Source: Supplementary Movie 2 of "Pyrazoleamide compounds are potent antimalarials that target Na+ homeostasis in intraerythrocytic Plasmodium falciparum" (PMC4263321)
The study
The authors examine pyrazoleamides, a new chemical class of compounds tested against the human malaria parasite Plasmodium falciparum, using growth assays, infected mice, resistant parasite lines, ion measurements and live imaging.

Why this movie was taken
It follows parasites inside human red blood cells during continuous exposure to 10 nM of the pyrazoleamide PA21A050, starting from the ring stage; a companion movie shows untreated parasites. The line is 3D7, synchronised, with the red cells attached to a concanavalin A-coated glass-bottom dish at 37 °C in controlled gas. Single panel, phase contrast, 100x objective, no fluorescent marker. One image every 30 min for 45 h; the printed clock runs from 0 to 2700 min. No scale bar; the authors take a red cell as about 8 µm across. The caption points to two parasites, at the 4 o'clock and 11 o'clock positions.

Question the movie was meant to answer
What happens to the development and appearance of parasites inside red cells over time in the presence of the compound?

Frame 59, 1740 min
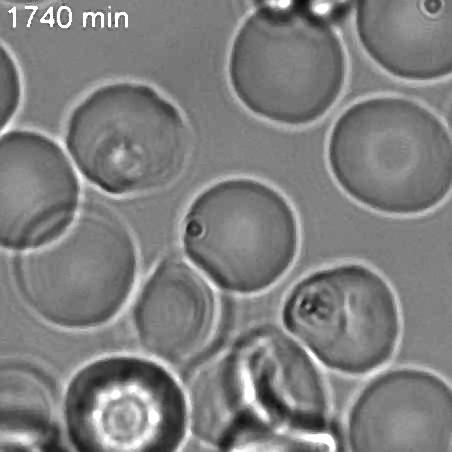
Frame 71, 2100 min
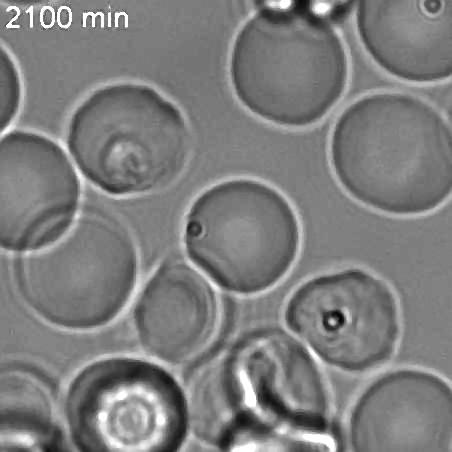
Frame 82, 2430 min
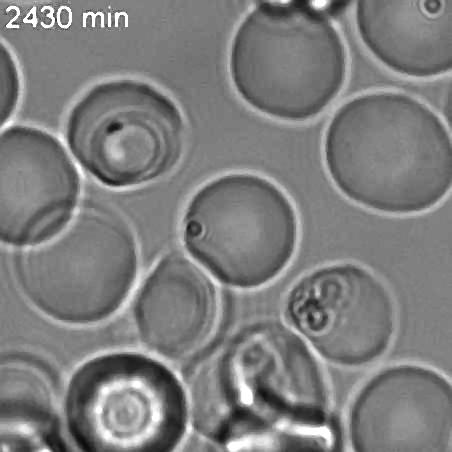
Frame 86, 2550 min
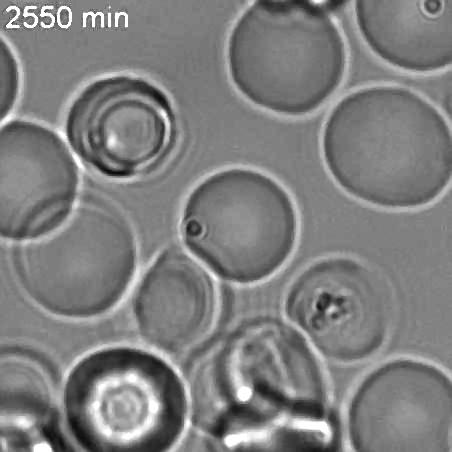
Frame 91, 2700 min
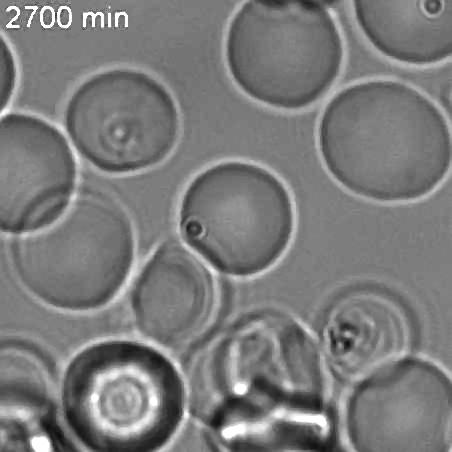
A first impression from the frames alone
The swollen body collapses while the host membrane stays closed: an egress-like sequence without release of the host's contents in one burst. Seen: the host rounds up and gains edge contrast, and the internal sphere then disappears between 2550 and 2580 min. By 2610 min only faint ring-like remnants lie in a smooth host. The host keeps a continuous outline and visible density to 2700 min, no daughter cells appear, and the dark granule is no longer visible. Its earlier scallops and dark shoulder are also absent in the sampled later frames. Known: in normal egress the vacuole rounds and its membrane breaks shortly before the red cell membrane does. Inference: the inner compartment may have ruptured alone, either as simple osmotic failure or as an untimely, incomplete version of the egress sequence. The missing granule is unexplained: it may have dispersed, left the focal plane or been expelled. The 30 min interval hides the event itself.

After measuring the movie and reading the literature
Drug-swollen malaria parasite collapses; red cell keeps outline
In one red blood cell treated with a drug that lets sodium into malaria parasites, the parasite swells to more than half the cell's width and vanishes within half an hour, yet the red cell keeps its outline for at least two more hours instead of emptying as cells do when parasites normally escape.

What cannot be tested comes first: this movie has no membrane labels, no inhibitors and one image per 30 min, so it cannot say which membrane broke or whether a programme drove it. The full sequence is seen in one of the two treated parasites.

In that cell, at 11 o'clock, a parasite sphere about 4.3 µm wide stands in an 8 µm red cell at 2550 min and is gone at 2580 min; only small moving ringlets remain. A neighbouring cell's edge is steady, so focus is not to blame.

The host reacts. While the sphere is swollen, the host's outline covers about a quarter less area and its edge is sharper. In the interval when the sphere vanishes, the area springs part of the way back and stays 13% below its start. I infer a flat cell forced towards a ball and then released. The outline is closed in all five remaining frames. In two of two control egress events the same kind of measure falls almost to background within an hour; here it does not. So the host did not empty as in egress.

Evidence against a fuller claim: the top edge is 12-20% fainter afterwards, although the whole free outline is unchanged. A small leak remains possible, and phase contrast cannot weigh haemoglobin. The granule's disappearance is weak evidence, since it was faint in 28 of 32 frames before the swelling. The 4 o'clock cell is not a true repeat: its host keeps its edge through the authors' burst window, but there is no area dip, no rebound and no strong ring, and its edge fades away by the end. Whether that late fading is lysis or partly focus is untested.

Osmotic failure is the best reading. The paper shows rapid sodium entry, swelling to 4.6 µm within two hours, and names the bursting of this very parasite at 2400-2600 min. It also raises the egress-like idea itself. Against that idea, normal vacuole rounding is described as calcium-dependent and without swelling, and the compound did not significantly change calcium in isolated parasites. A later study links Na+-dependent swelling to lysis or leakage of the host at these stages, which differs from the lack of emptying here.

What is left beyond the passages read is small: one red cell that deforms, relaxes and outlasts its parasite's collapse by at least two hours. The observation is sound, the main event and both explanations are in print, and the host detail needs more cells.

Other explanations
1. Untimely, incomplete egress programme (about 10%). For: the authors propose it; treated trophozoites show schizogony-like features (PMC4881962). Against: normal vacuole rounding occurs without swelling and depends on calcium (PMC11731718), whereas this sphere swells and lasts at least 90 min; 1 nM compound did not significantly change Ca2+ in isolated parasites (Fig. 4d); no daughter cells. Inhibitor test not available.
2. Brief opening of both membranes with resealing and partial haemoglobin loss (about 12%). For: lower top-sector rim and smaller host. Against: mean rim over the free outline is unchanged and area x rim is only slightly below its pre-swelling value (582-635 against 641-663). Phase contrast is not a mass measure, so this is undecided.
3. Focus change or drift (under 3%). Against: the neighbour's rim is constant and the sphere is absent in 5 of 5 later frames.
4. Parasite ejected whole (very low). No body or debris outside, but it could leave within a 30 min gap.

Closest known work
Nearest: PMC4263321 (opened, source). Same event reported as swelling and bursting, with the egress-like idea; host cell not described in the passages read.
PMC9747762 (opened): PfATP4 inhibitors cause Na+-dependent swelling and lysis or leakage of hosts carrying trophozoites or early schizonts, by a reporter-release population assay. Same drug effect; differs in finding host leakage and in giving no single-cell order.
PMC4881962 (opened): same compound; premature schizogony-like changes in fixed cells, some forms lying in the red cell cytoplasm within a vacuole-like membrane.
PMC11731718 (opened): normal egress order, vacuole before red cell membrane.
PMC5995868 (opened): swelling of isolated parasites.
PMC10072447 (opened): engineered cation channel in the parasite membrane; no time-lapse bursting in the passages read.
PMC4267363, PMC5971608, PMC6368063 could not be opened, so prior description of host survival there is not excluded.
Left as new: the host's area dip and rebound and its persistence, in one cell.

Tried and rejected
Focus or scaling artefact: rejected by the neighbour cell. Host emptying as in egress: rejected for these frames; the same kind of rim measure detects it in 2 of 2 control events. Expelled granule: unsupported. My earlier statement that the 4 o'clock cell repeats the collapse: withdrawn; it shows no area dip, rim rise or strong ring. My earlier statement that the host became paler: withdrawn as a general claim, because only the top-sector rim fell. The 30% fall in area x rim is relative to the swollen state, not to the state before swelling. A control reference sector in a check missed its edge and was replaced in a check. Ring fits lock onto small ringlets before frame 79 and are used only to contrast frames 83-86 with 87-91.

